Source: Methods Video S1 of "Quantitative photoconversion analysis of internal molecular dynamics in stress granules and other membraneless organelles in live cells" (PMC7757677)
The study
A protocol for labelling part of a membraneless organelle with light in living cells, so that protein movement inside it can be compared between conditions.

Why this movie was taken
It illustrates the photoconversion step. Live HEK293T cells carry the stress granule protein PABPC1 tagged at its own gene (CRISPR-Cas9) with Dendra2, whose emission shifts irreversibly from green to red after 406 nm light. Green is unconverted protein (488 nm excitation); red is converted protein (561 nm). In the protocol, granules are induced with 200 µM sodium arsenite for 1 h; the caption does not restate this. One confocal plane is filmed at high zoom with the granule near the centre. The laser is aimed at one point on it and started manually, in pulses of about 100 ms; the red cross probably marks this point. Acquisition in this step is about 30 frames per second; the movie's playback timing is not stated. No clock or scale bar is visible in the supplied frames.

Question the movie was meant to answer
Do the green and red signals in and around the granule change during the recording, and if so when and where?

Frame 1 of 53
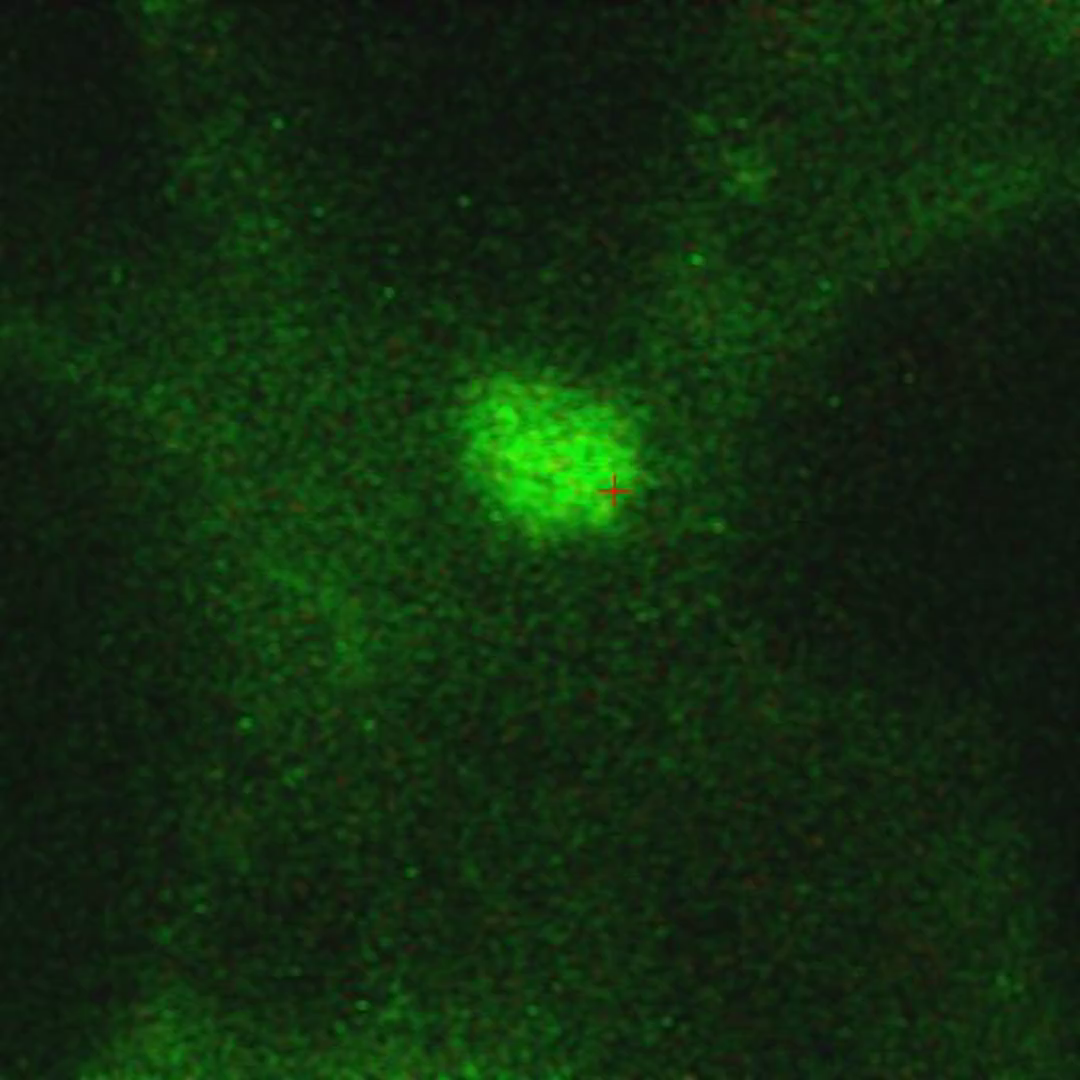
The PABPC1 in this cell is concentrated in a stress granule, a membraneless condensate of RNA and protein. PABPC1 binds the poly(A) tails of mRNAs. From other work, arsenite activates the kinase HRI, which phosphorylates eIF2α and blocks translation initiation [PMC5344523]; ribosomes run off, and the exposed mRNAs condense with G3BP1 and other RNA-binding proteins, bringing PABPC1 with them. With no membrane in the way, molecules can move within the granule and exchange with the cytoplasm, at rates set by their binding to RNA and other proteins.

The experiment will mark PABPC1 at one point, near the granule's margin if the cross is the laser target. Light breaks the Dendra2 backbone beside its chromophore permanently, so later changes in the converted signal should mostly reflect movement, loss by bleaching, or further conversion.

The granule now appears to be in its pre-conversion state: unconverted PABPC1 fills it far above the dim cytoplasmic pool, and there is no converted patch at the target. A very faint signal in the converted channel follows the unconverted signal evenly through the granule, so it is probably spillover or slight background conversion, not a local mark. The granule is irregular and mottled. That could reflect uneven internal packing, but detector noise in fast scanning could also produce it. The darker surrounding areas may be nucleus or cell-free space; no marker distinguishes them.

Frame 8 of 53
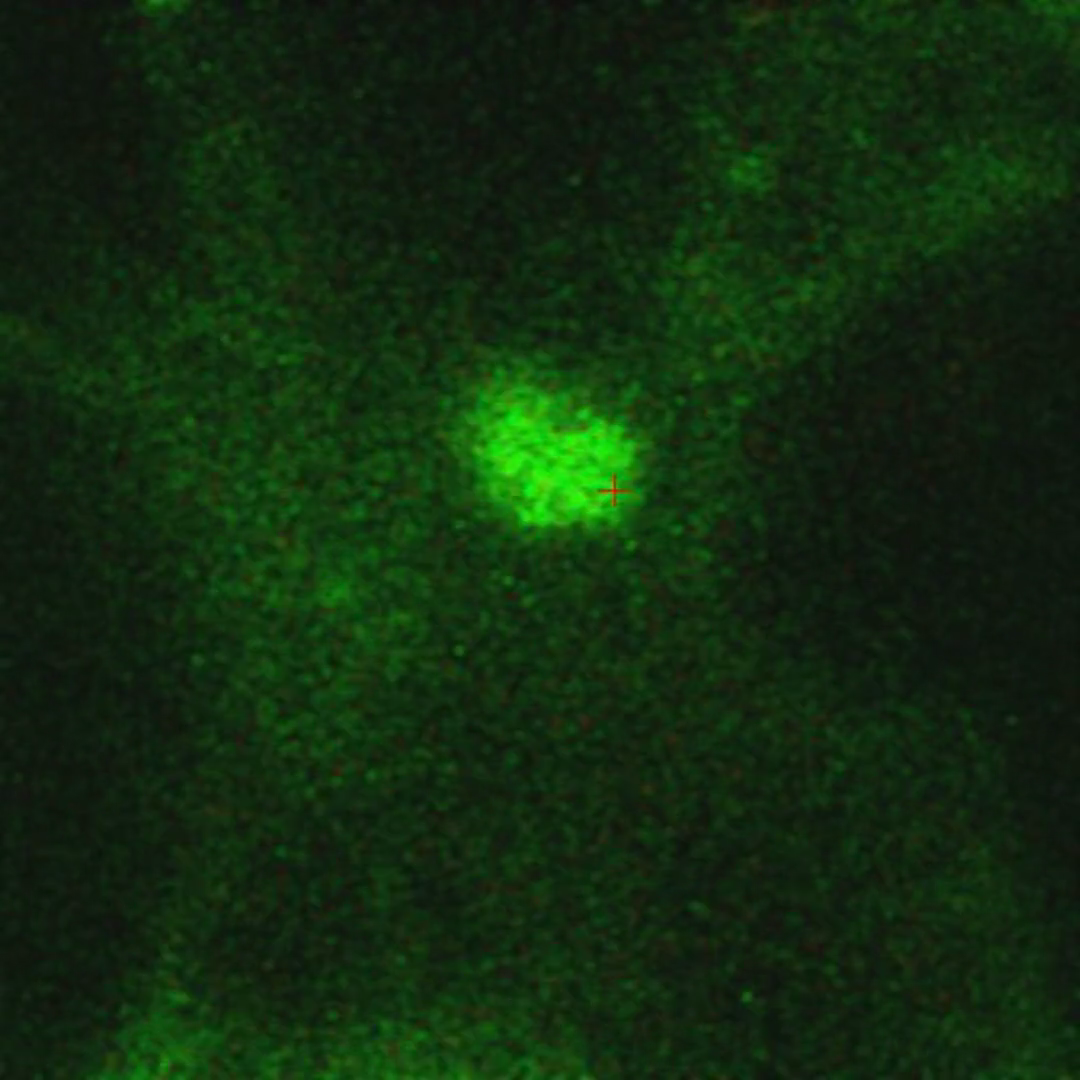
The stress granule has not visibly changed: unconverted PABPC1 stays as concentrated as before, and no converted patch has appeared at the target or in the cytoplasm around it. Conversion therefore has either not been triggered yet or is too weak to see. This stretch serves as a baseline, in which the imaging light causes no obvious conversion or bleaching. A steady total does not mean the molecules are still, because PABPC1 entering and leaving in balance would look the same; only a marked subset can reveal that traffic.

The granule keeps its place and overall outline, with only small wavering at its edge, but its fine mottling differs from frame to frame. That favours detector noise over fixed internal packing as the main source of the texture, although real structure could still lie beneath it. A faint PABPC1 spot in the cytoplasm beyond the granule persists, and is possibly a smaller or out-of-focus granule.

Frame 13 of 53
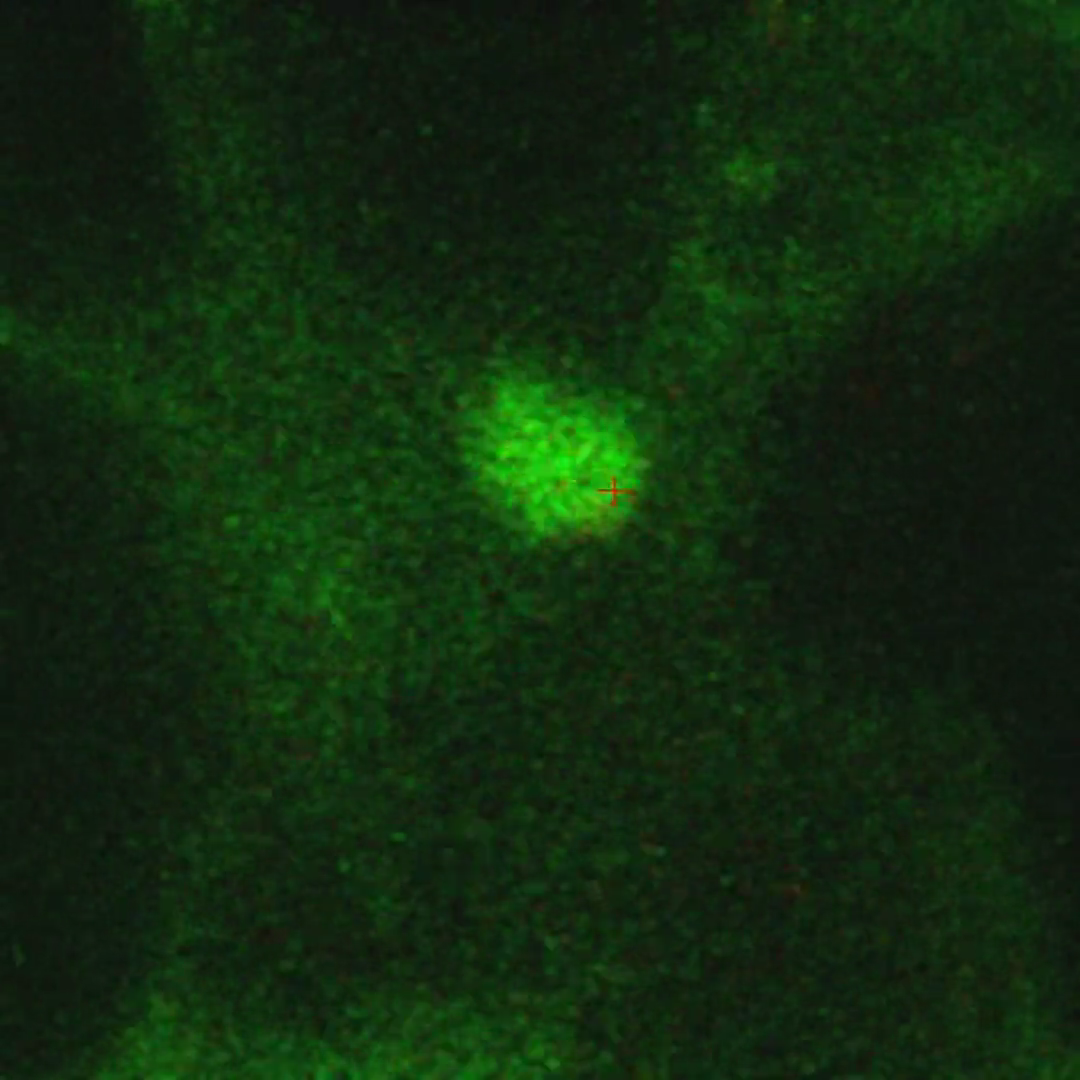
Photoconversion is probably just beginning. Through frame 12 the stress granule shows no converted patch, but in the latest frame converted PABPC1 gives a faint, continuous tint along the granule's margin beside the target. The earlier faint signal was spread evenly through the granule, whereas this is grouped where the laser is expected to act. It is still weak and seen in only one frame, so it needs to persist or grow to count as onset.

If real, only a small fraction of the local Dendra2 has converted so far, since unconverted PABPC1 still fills the same region. Unconverted signal also drops by about an eighth across the whole granule between frames 11 and 13, including the side far from the target, while the cytoplasm loses only a few percent. This loss is wider than the tint, so conversion at the target cannot account for all of it. It follows a steady baseline, so gradual imaging bleaching is a poor explanation; stray conversion light bleaching or dimming the unconverted form, or a small focus shift, would fit better.

The tint lies a little off the cross, by about a sixth of the granule's width, which could reflect beam misalignment or early spread of marked molecules. No converted protein stands out in the far side of the granule or the cytoplasm.

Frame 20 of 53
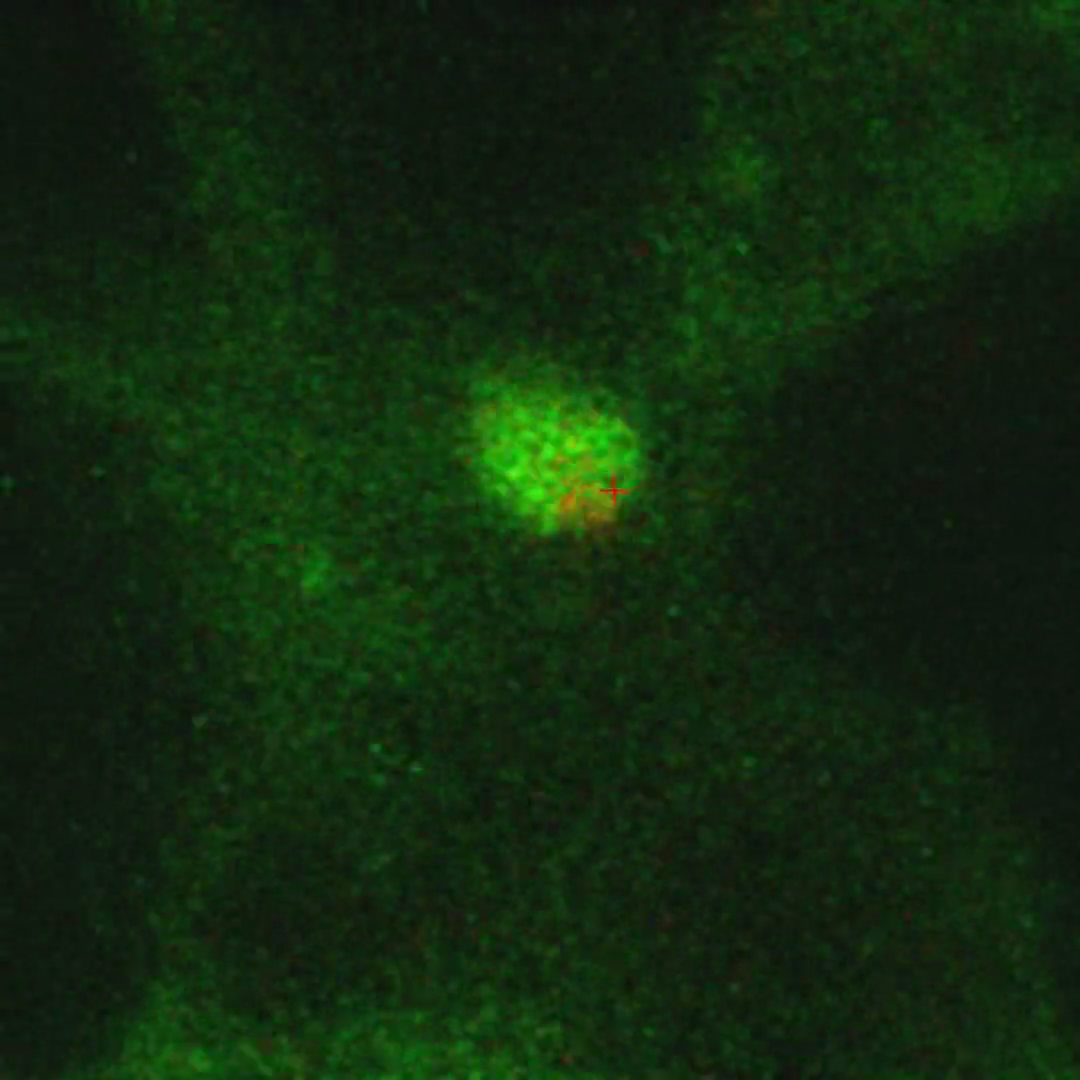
Photoconversion is now confirmed: the faint tint persisted and grew into a distinct patch of converted PABPC1 at the granule's margin beside the target. It stood well above baseline by frame 15, was clear to the eye by about frame 17 and is strongest in the last two frames. Conversion has therefore outpaced dispersal and bleaching so far, probably over repeated or continuing pulses. Unconverted PABPC1 keeps falling within the patch while staying nearly level in the granule's middle, as expected if the same molecules are switching form, although local bleaching could add to the loss.

Weaker converted signal also reaches toward the granule's centre. This could be marked PABPC1 moving inward or conversion by the outer part of the beam; while conversion may be continuing, the two cannot be separated. The patch stays consistently to one side of the cross, which favours beam offset over early spread.

Only a trace of converted signal lies in the cytoplasm just beyond the targeted margin, little enough to be blur from the patch. Unconverted PABPC1 in the surrounding cytoplasm has now dropped by about a tenth. Because that loss began together with conversion and not at the start of filming, steady imaging bleaching alone does not explain it.

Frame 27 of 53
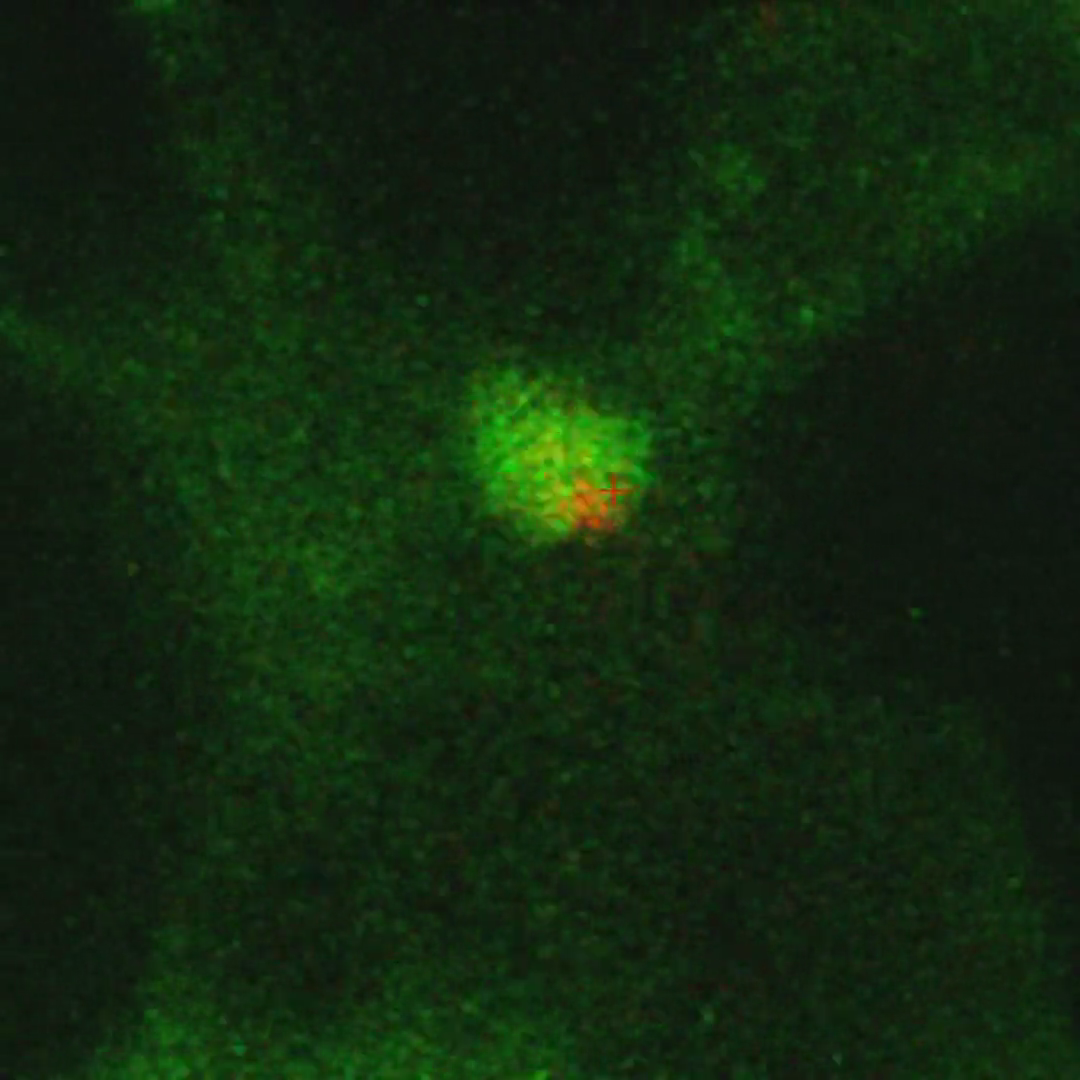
Converted PABPC1 is still accumulating at the granule's margin faster than it disperses or bleaches, so conversion is probably continuing. The patch stays beside the target and becomes more intense, most clearly from about frame 25, while unconverted PABPC1 there falls further.

A weaker converted signal now mixes with unconverted PABPC1 through the granule's middle, grading down toward the side farthest from the target. This broadening fits marked molecules moving inward as they unbind and rebind RNA and protein partners, with unmarked ones taking their place. The steep gradient suggests mixing has not caught up with local production, though stray conversion by the beam's edges could create a similar gradient.

A faint halo of converted PABPC1 now appears in the cytoplasm beside the patch, reaching roughly half a granule width beyond the targeted margin; the cytoplasm on the opposite side shows none. It is only a few percent as strong as the patch. Marked molecules may be leaving the granule, but the beam sits at the margin and could also convert cytoplasmic PABPC1 directly, and out-of-focus light from the patch may contribute.

Unconverted signal also keeps dimming across the granule and the cytoplasm. Internal exchange with the converting zone could drain the granule; bleaching by stray conversion light or slight focus drift could also contribute.

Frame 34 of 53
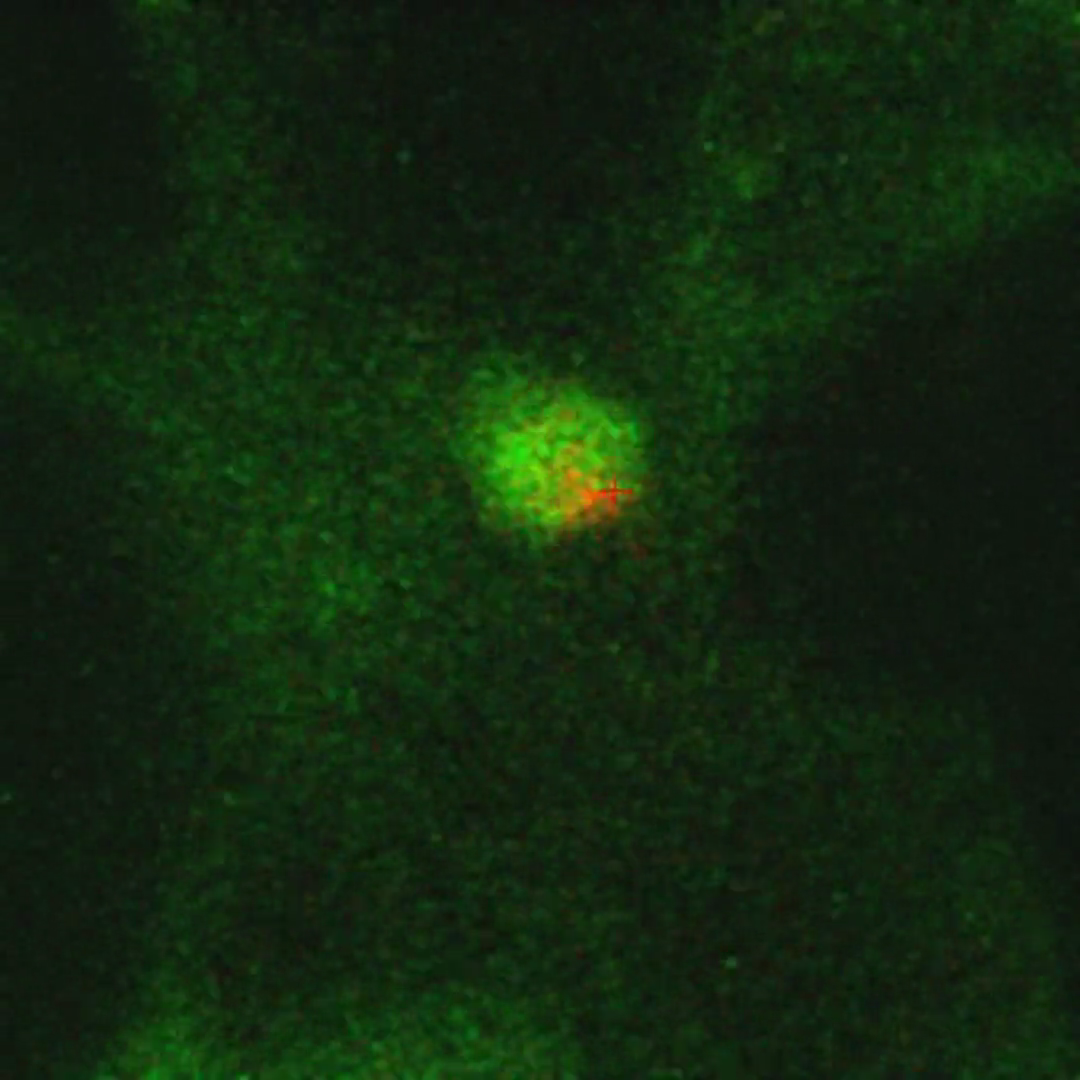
Conversion and spreading now seem close to balance in the granule. Converted PABPC1 gains a little more at first, until about frame 29, and then stays level at the targeted margin, varying only about as much as neighbouring frames do. Continued pulses could be replacing marked molecules as they disperse or bleach; alternatively, the pulses have stopped and binding to RNA and other partners holds PABPC1 back. The pulse times are not shown, so these cannot be separated.

Converted protein still mixes with unconverted PABPC1 through the middle, while the far side gains only a little and stays mostly unconverted. Marked molecules have therefore not evened out across the granule. The patch's edge covers the cross, but its brightest part stays to the same side of it as before, so the offset persists and still favours a misaligned beam.

The far corner of the granule looks dimmer and its outline slightly rounder, possibly because that corner has faded or the focus has shifted. The faint converted halo in the cytoplasm beside the patch persists without growing, as if supply and dilution there were also nearly balanced.

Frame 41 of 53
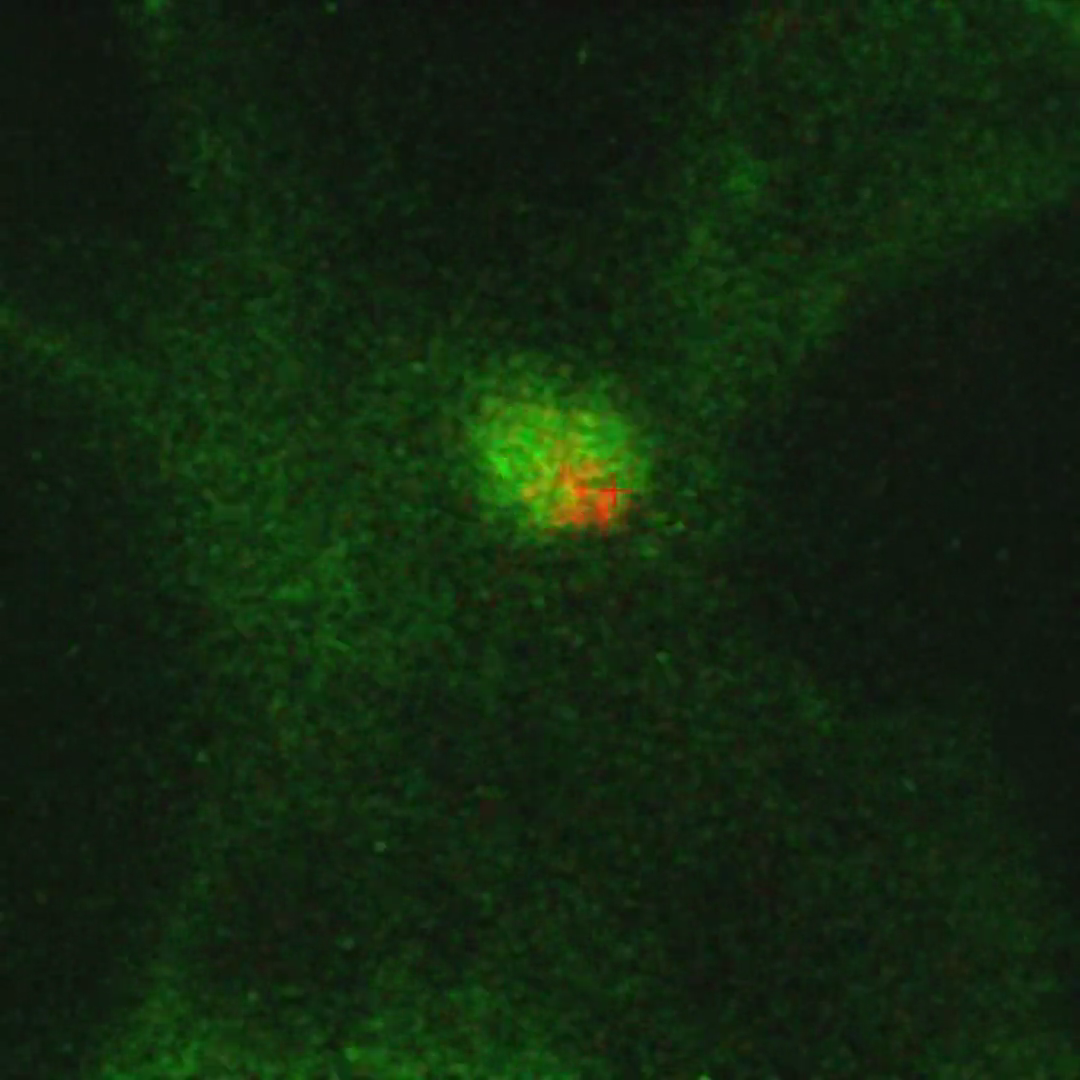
Converted PABPC1 is still held mainly at the targeted margin, and conversion has probably not stopped. The patch dims slightly around frames 36 and 37, then is stronger from frame 38 to 41, its highest level so far. Molecules already marked could not rebuild the patch simply by spreading, so a real gain would favour continued pulses over the alternative that they had ended. The gain is only a little larger than the flicker. Unconverted signal does not rise with it, so a simple return to focus is a less likely cause.

Converted PABPC1 mixes with unconverted protein through the granule's middle, while the far side remains mostly unconverted. This persistent gradient suggests that binding to RNA and protein partners slows mixing relative to local production. Unconverted signal looks somewhat dimmer across the granule than at frame 34, consistent with drainage into the converting zone or with bleaching.

The weak converted halo remains in the cytoplasm next to the patch but does not brighten along with it. Blur from the patch should have brightened too, so at least part of the halo is probably converted PABPC1 in the cytoplasm, whether it escaped or was converted there.

